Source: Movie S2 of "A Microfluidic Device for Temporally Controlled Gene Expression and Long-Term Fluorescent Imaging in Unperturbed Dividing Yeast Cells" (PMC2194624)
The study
The authors grow budding yeast (Saccharomyces cerevisiae) as a flat colony between a PDMS-coated coverslip and a cellulose membrane, with medium flowing above at 32°C, and test how medium switches control inducible promoters in single cells.

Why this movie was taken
It is part of the characterisation of the MET3 promoter, which methionine represses. Cells carry MET3pr-Venus-deg, a yellow fluorescent protein destabilised by the CLN2 PEST sequence, and MYO1-mCherry, a bud neck marker. They grow in 10x methionine, are shifted to medium without methionine for 15 min at about 420 min, then returned to 10x methionine. Left: phase contrast with MYO1-mCherry (red). Right: Venus channel (yellow). Blue contours: cells whose mean fluorescence is measured. The orange segment on the bottom time bar probably marks the methionine-free period (not stated). One frame every 3 min; printed clock 405 to 660 min. White scale bar, length not given.

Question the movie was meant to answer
Does Venus signal change in the cells around a temporary methionine removal, and if so when, for how long, and how similarly between cells?

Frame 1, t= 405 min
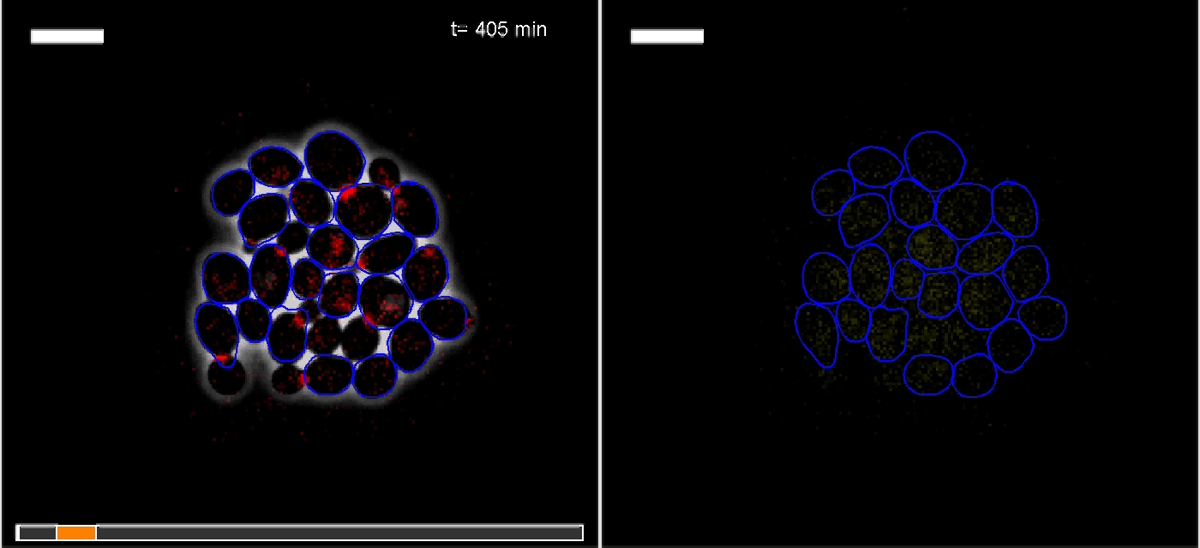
The colony is holding its MET3 promoter off in 10x methionine, about 15 min before methionine is removed. MET3 encodes ATP sulfurylase, which starts sulfate assimilation, a costly pathway that cells do not need when methionine is supplied. Other work shows that its activator, Met4, is restrained through the ubiquitin ligase SCF-Met30 when sulfur amino acids are plentiful, and that Met4 reaches MET-gene promoters through Cbf1 and Met31/Met32 (PMC2526995). As sulfur amino acids run down, Met4 becomes active there.

Here that promoter drives Venus carrying the Cln2 PEST sequence, which targets it for rapid destruction. Its level should therefore follow recent synthesis, delayed by transcription, translation and fluorophore maturation. The 15 min pulse tests how quickly the cells derepress, how well they shut off again, and how uniformly they do both.

Nearly thirty cells, 22 of them outlined, lie in one flat layer, several with small buds, and Myo1-mCherry is concentrated at some mother–bud junctions, where the myosin ring assembles before cytokinesis, so the colony is proliferating. Venus is barely above background in every outlined cell. A few central cells read slightly above the gaps between cells, probably from autofluorescence and stacked light, although slight promoter leak cannot be excluded.

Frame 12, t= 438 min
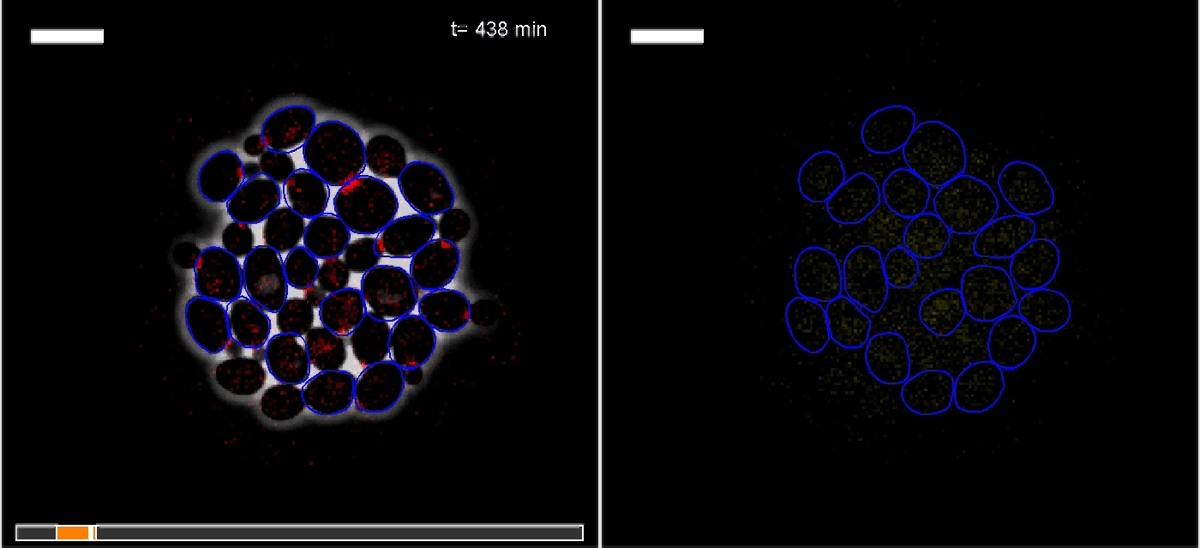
The colony has now spent most of the methionine-free pulse without visible reporter output: Venus in the outlined cells is still at the dim, flickering background level. That does not mean MET3 is still off. After the switch at about 420 min, fresh medium must reach the cells through the membrane, and their internal methionine and S-adenosylmethionine must fall far enough to free Met4. Venus must then be transcribed, translated and become fluorescent. Transcription has probably begun, but this movie cannot see it.

Growth and division continue meanwhile, so the cells are probably living on stored sulfur metabolites. One edge mother loses its strong neck Myo1-mCherry by 408 min and its bud then rounds apart, consistent with cytokinesis before the switch. A second, lower-edge pair keeps its neck Myo1 at 420 min and has lost it by 426 min, so ring disassembly also proceeds around the start of the pulse itself. Other edge cells put out buds that keep enlarging, with Myo1 marking several necks. No obvious arrest of budding or cytokinesis would explain the silent reporter.

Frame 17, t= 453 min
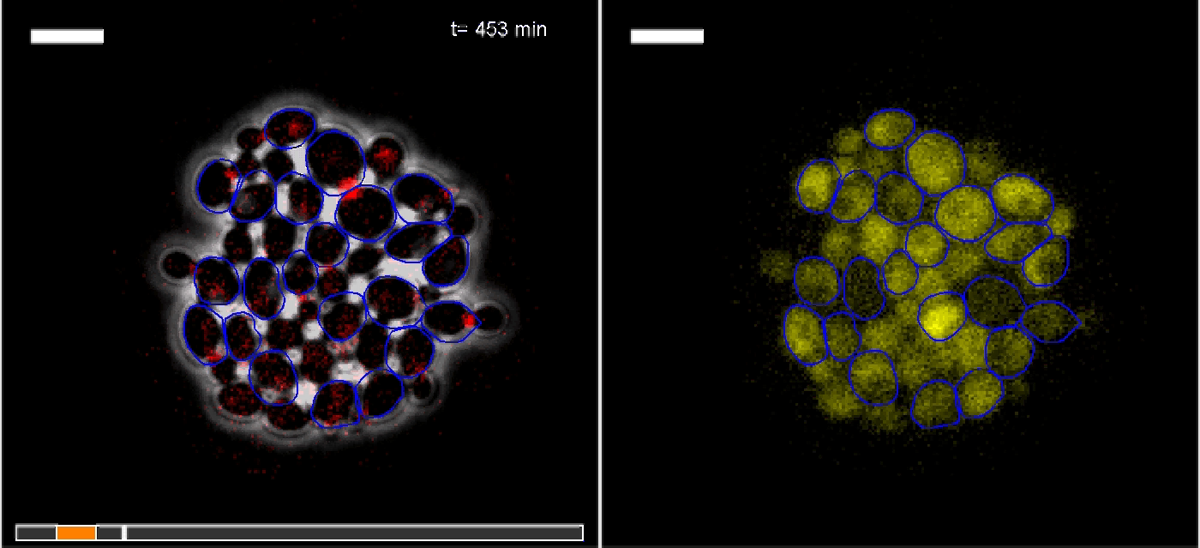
The colony has derepressed MET3, and its output is now arriving largely after methionine has been restored. Venus is clearest in one central cell at about 441 min, when about half the outlined cells already edge above their earlier range; all read higher by 444 min and keep climbing to 453 min. This supports transcription having begun during the silent pulse: mRNA made then is probably still being translated, while Venus already made is still maturing. Promoters may also fire until methionine re-enters and Met4 is restrained again. For now, Venus gain outpaces its PEST-driven destruction.

Onset is fairly synchronous, but amplitude is not. The early central cell remains brightest, while two large interior cells and a budded edge cell stay dim beside bright neighbours, so medium access alone is an unlikely explanation. They may differ in sulfur reserves, Met4 activity or Venus turnover. The two dim interior cells are no brighter than the gaps around them, so much of their gain could be neighbours' scattered light. Darker pockets within several bright cells are probably vacuoles excluding Venus.

The dim edge mother keeps strong neck Myo1 beside its enlarging bud, so low output does not mean growth has stopped.

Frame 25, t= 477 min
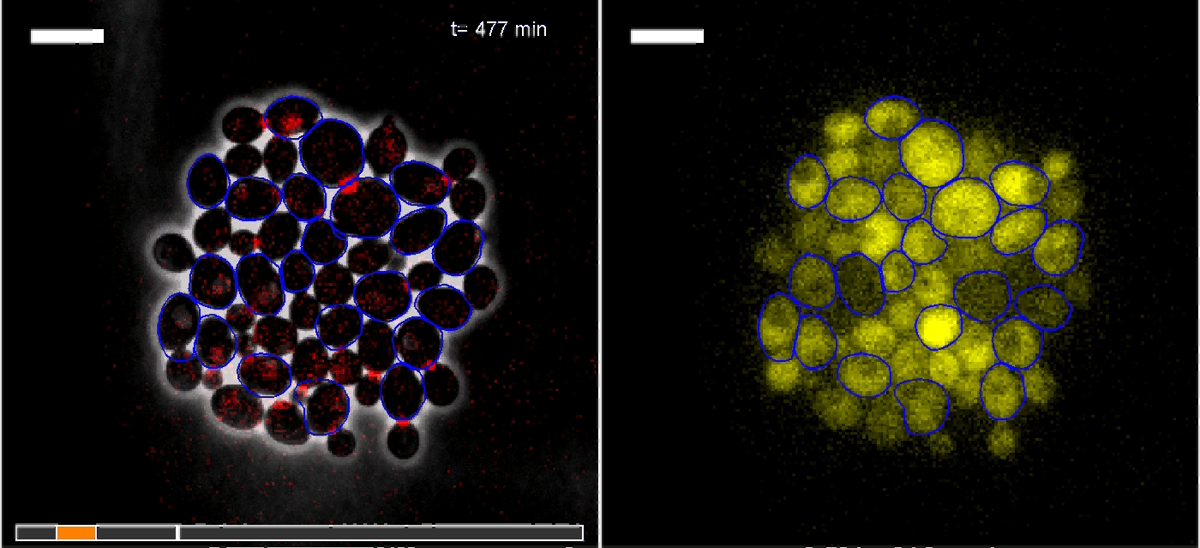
The colony is passing from net Venus accumulation to a plateau, the first sign that re-repression is reaching the protein. Venus rises quickly in most cells until about 462–465 min, then levels off; a few, mostly along one colony margin, have lost about a quarter of their peak by 477 min. With methionine back, Met4 is probably restrained again and leftover reporter mRNA is decaying, so dwindling synthesis and maturation no longer outpace PEST-driven destruction and dilution by growth. The two large, bright upper cells still hold their signal, so decline is not synchronous. The brightest central cell and part of an outlined cell beside the large pair saturate the display, hiding their true peaks.

The two interior cells and the edge mother gain signal on the same time course as the others but reach only about half the typical level, so they are weak rather than late. The two interior cells still only match the light in the gaps beside them, so their own output is unproven; the edge mother stands above her surroundings and therefore does respond, weakly. She loses her neck Myo1 between 465 and 468 min and her bud then shifts alongside, consistent with cytokinesis. That daughter is dim too, as expected from cytoplasm shared before division.

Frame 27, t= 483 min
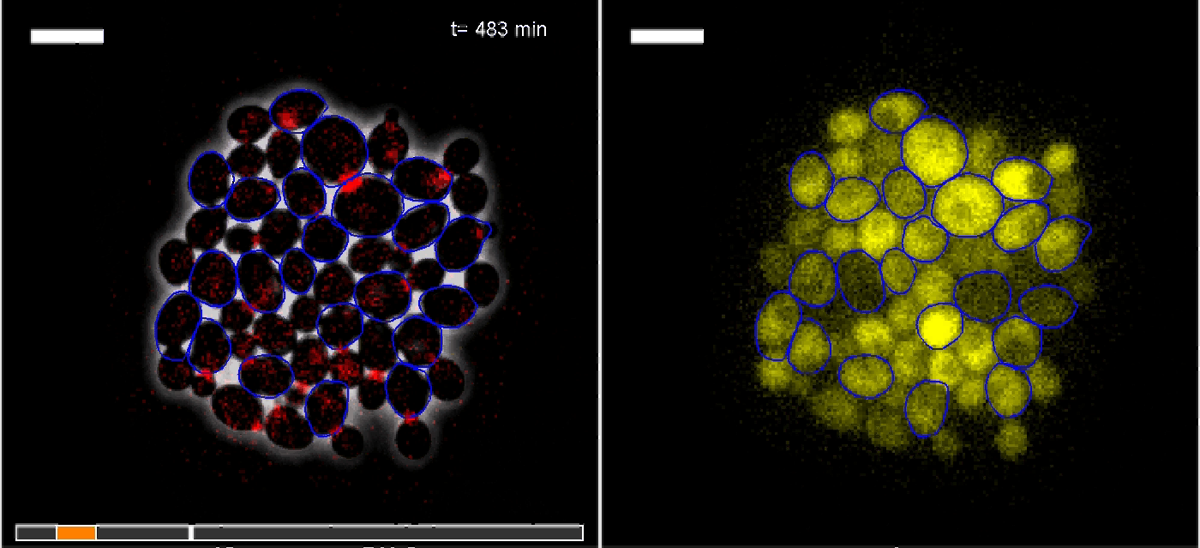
The colony is still on its broad Venus plateau: the typical outlined cell is unchanged over these 6 min, and small rises and falls of individual cells are within frame-to-frame noise. The two large upper cells hold their signal, and the brightest central cell still saturates. A plateau does not mean MET3 is still on: in other yeast work, GFP carrying the Cln2 PEST sequence has a half-life below 30 min (PMC7136757), and residual mRNA and maturing Venus probably offset the loss for a while. The weak responders remain dim.

Growth and division continue. An unoutlined interior cell enlarges a small bud, and a right-edge cell appears to begin one beside a Myo1 spot. The lower-edge mother and bud keep Myo1 at their neck, so their ring has not yet disassembled.

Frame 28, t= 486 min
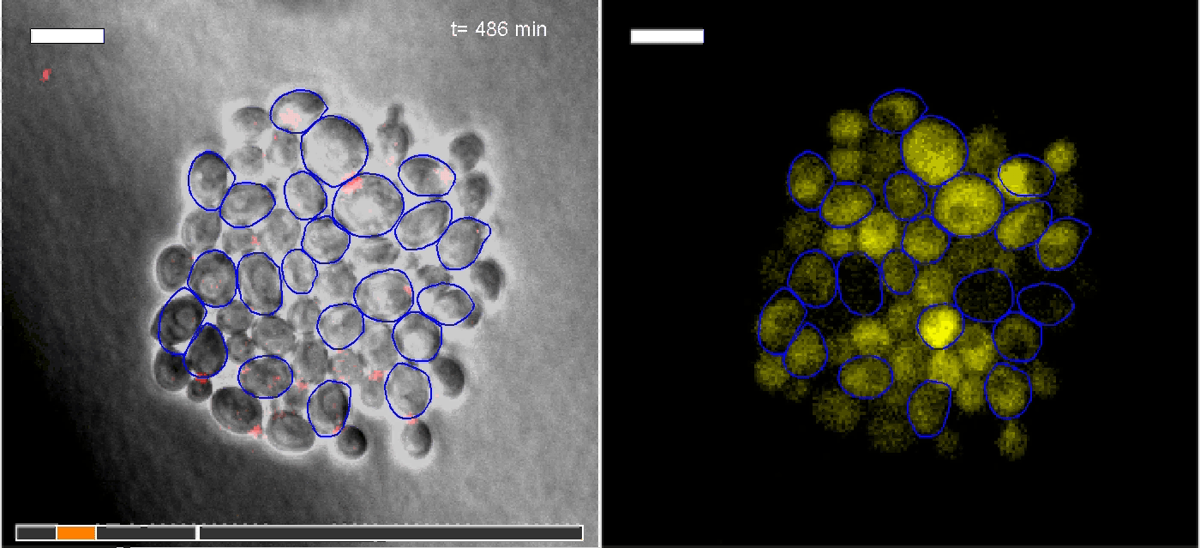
The colony is probably still on its Venus plateau, but this frame cannot measure any change. Venus looks abruptly dimmer in strong and weak responders alike and in the haze between cells, by roughly the same amount in each. PEST-driven destruction would remove a share of each cell's Venus, so it should take much more from bright cells than from dim ones, and not this much in 3 min; re-repression acts on new synthesis rather than on protein already made. A uniform loss, with phase contrast and the Myo1 channel changing at the same moment and no blur in the Venus image, instead points to a shift in the recorded background level.

The central cell and two large upper cells remain brightest, while the two interior weak responders and the edge mother fall almost to black. That blackness comes from the lowered floor and does not show how little Venus they hold.

Myo1 still marks the junction between the two large upper cells and the lower-edge neck, and buds remain in place, so no new division is evident.

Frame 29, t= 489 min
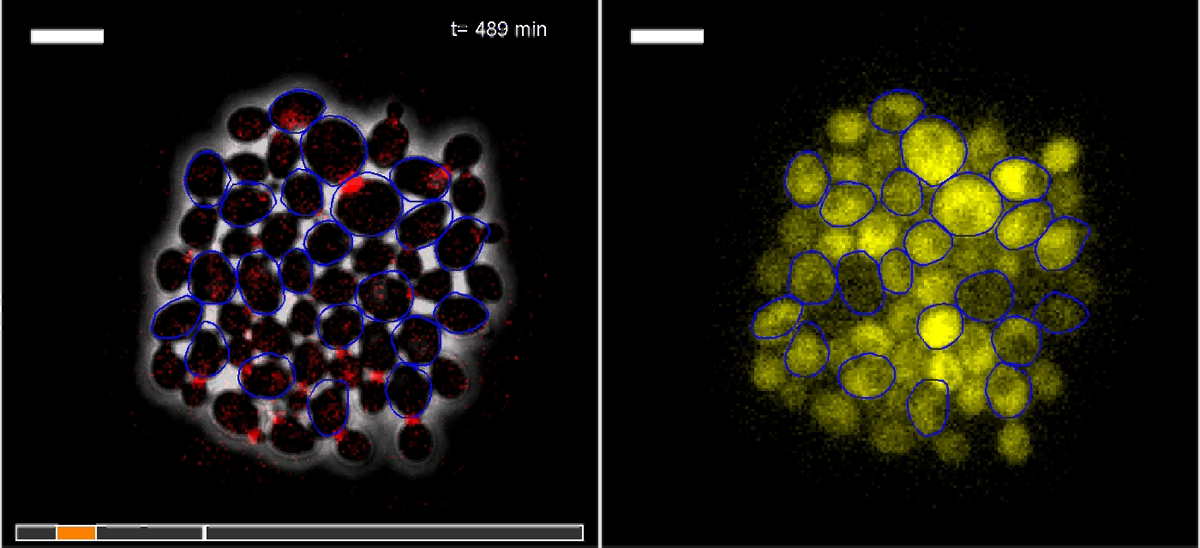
The colony still holds most of the Venus it made after the pulse. Signal returns within 3 min in strong and weak responders by the same amount, to its level before the dip. Re-repressed cells would be unlikely to rebuild Venus this fast and equally, so the change at 486 min was a passing shift in recorded level rather than a burst of degradation. Net decay is therefore still slow: PEST-driven destruction and growth are probably only starting to outrun leftover synthesis and maturation.

Weak responders regain their faint signal too. In the two interior ones it is no brighter than the light in the gaps beside them, so their own MET3 output remains unproven. The edge mother reads well above the gaps around her, so she does carry some Venus.

The cell cycle continues: the right-edge cell now has a distinct small bud beside its Myo1 signal, supporting the earlier suspected emergence. Myo1 still marks the two large upper cells' junction and several lower necks, so those rings have not yet disassembled.

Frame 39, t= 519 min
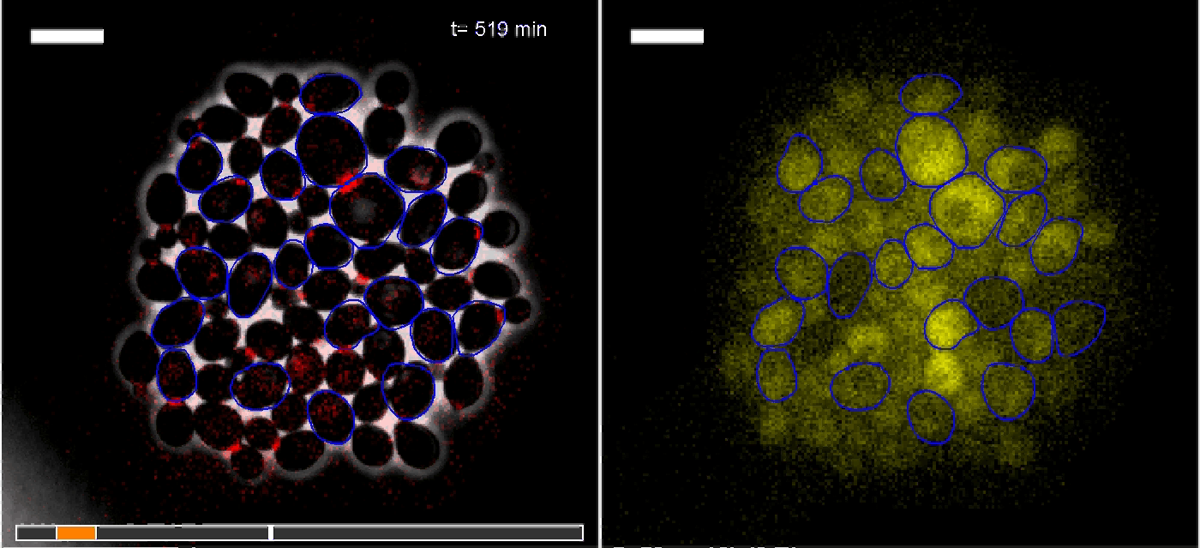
The colony is now clearing the Venus left from its pulse, as expected if methionine has shut MET3 off again. Loss is gradual and visible across most responding cells from about 498 min, unlike the abrupt dip at 486: the typical outlined cell loses about a third by 516 min. PEST-driven destruction and growth dilution now outpace any residual synthesis. The slight brightening at 519 min is haze, strongest in the darkest areas.

The central cell no longer saturates, and many others fade toward the weak responders. The two large upper cells fade too, and now stand out. They may have made more Venus, degrade it more slowly, or dilute it less; their greater thickness also boosts signal. Their junction keeps strong Myo1 throughout, so that pair shows no sign of finishing cytokinesis.

Elsewhere division continues: the lower-edge mother loses neck Myo1 by about 498 min, consistent with cytokinesis. Two outlined cells near the left margin put out buds beside Myo1 spots from about 501 min. The weak-responding edge mother gathers Myo1 at her outer side and buds there by about 510–513 min. Low MET3 output has therefore not kept her from re-entering the cell cycle.

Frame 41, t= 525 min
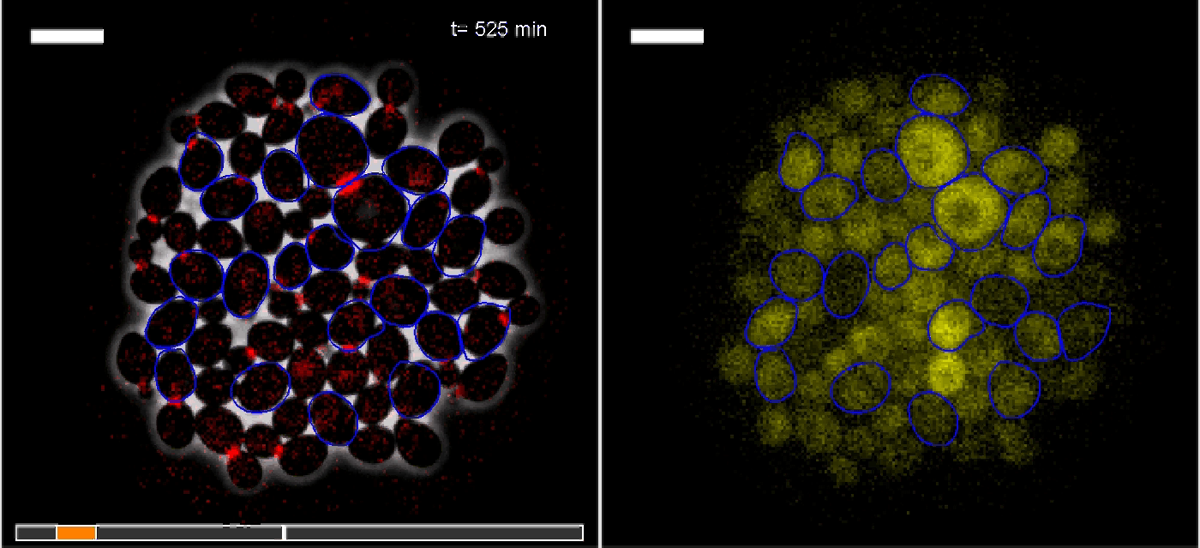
The colony is still clearing its Venus pool. The typical cell reads about a quarter lower than at 519 min, part of it because the haze lifts, but it is also clearly below its level before that haze, so the decline is real. As cell outlines sharpen, Venus does not rebound as it did at 489 min. This fits removal by PEST-driven destruction and growth dilution, with MET3 probably shut off again.

The two large upper cells and the central outlined cell with its bright neighbour below still hold the most Venus. The lower large cell shows a dim centre inside a brighter ring, probably a vacuole excluding Venus. The weak responders remain the dimmest, so the spread set during induction persists into decay.

The cell cycle continues: two outlined cells near the left margin keep Myo1 at the necks of growing buds, and a Myo1 signal shows between the central cell and its bright lower neighbour. Myo1 persists at the large cells' junction and several lower necks, and no division is evident.

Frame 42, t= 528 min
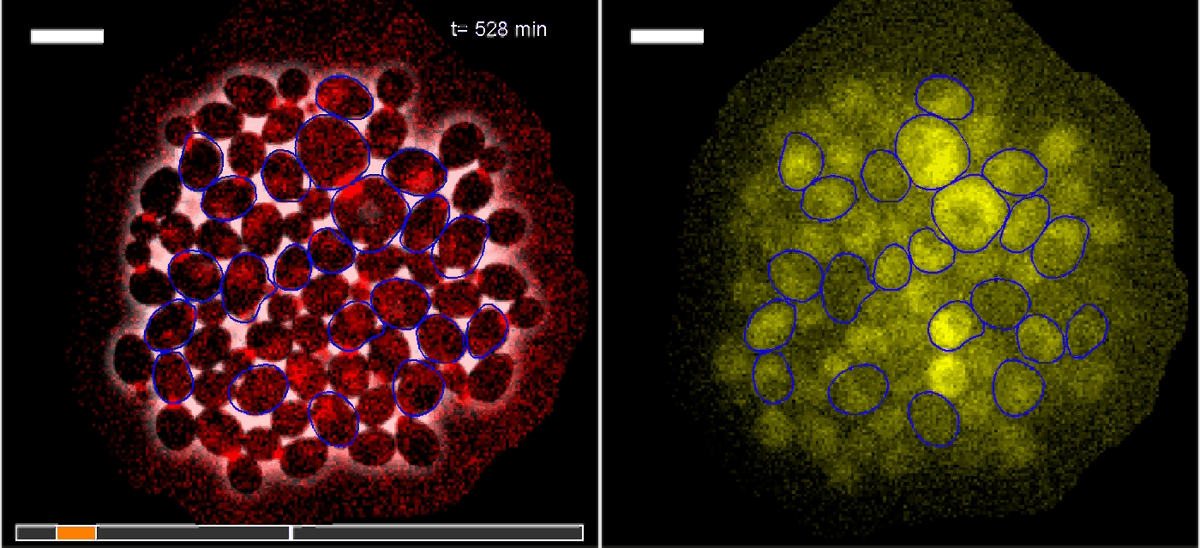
The colony shows no sign of switching MET3 back on; it is most likely still clearing Venus under restored methionine. The apparent rise over these 3 min includes cell-free medium around the colony, is about the same size in bright and dim cells, and is matched in the Myo1 channel, so it reflects raised background rather than new reporter. Renewed MET3 transcription would raise Venus inside cells and should not lift Myo1-mCherry with it.

The ranking between cells is unchanged: the two large upper cells and the central cell with its neighbour below remain brightest, while the two interior weak responders look no brighter than the haze around them. Their MET3 output was therefore probably very low.

Myo1 persists at the large cells' junction and beside the right-edge cell's bud, and the buds near the left margin stay in place; no new division is evident.

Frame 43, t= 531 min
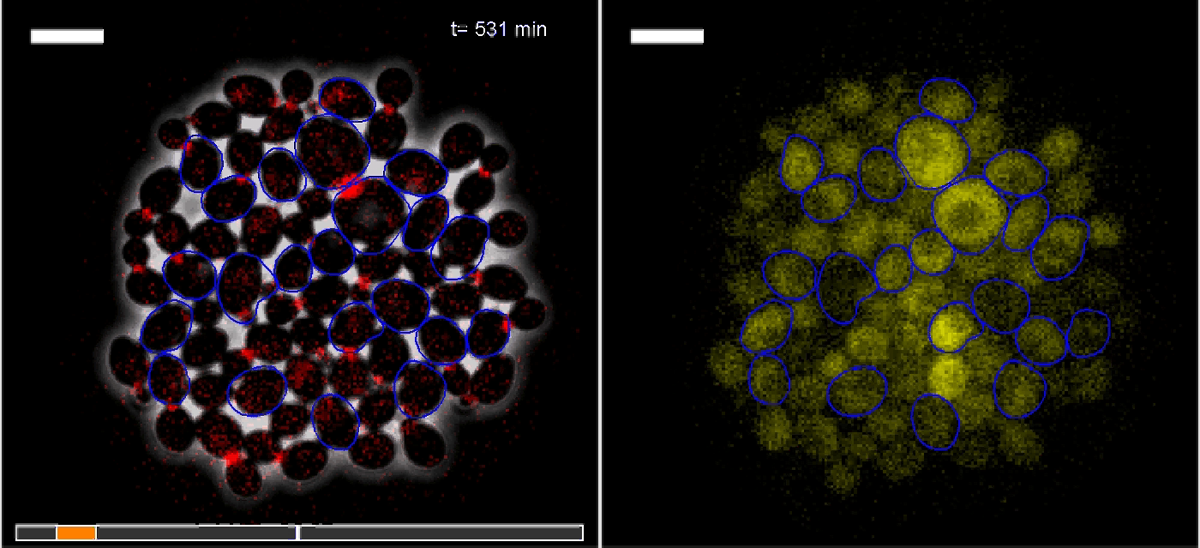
The colony still carries Venus left from the pulse and is most likely clearing it, with MET3 apparently off. Venus and Myo1-mCherry background fall together, including in cell-free medium, confirming that the 528 min rise was not reporter synthesis. Three minutes across such a background shift cannot give a decay rate.

The clearer view sharpens the differences between cells. The two large upper cells, the central cell and its neighbour below keep the most Venus. The edge mother is dim but still above the gaps around her, whereas the two interior weak responders only match theirs, so their trace may be light from brighter neighbours.

Myo1 now stands out between the central cell and that bright neighbour. If they are mother and bud, shared cytoplasm could explain their similarly high Venus. Myo1 persists at the large cells' junction and the right-edge bud neck, and two outlined cells near the left margin carry Myo1 at the necks of well-grown buds. No division is evident.

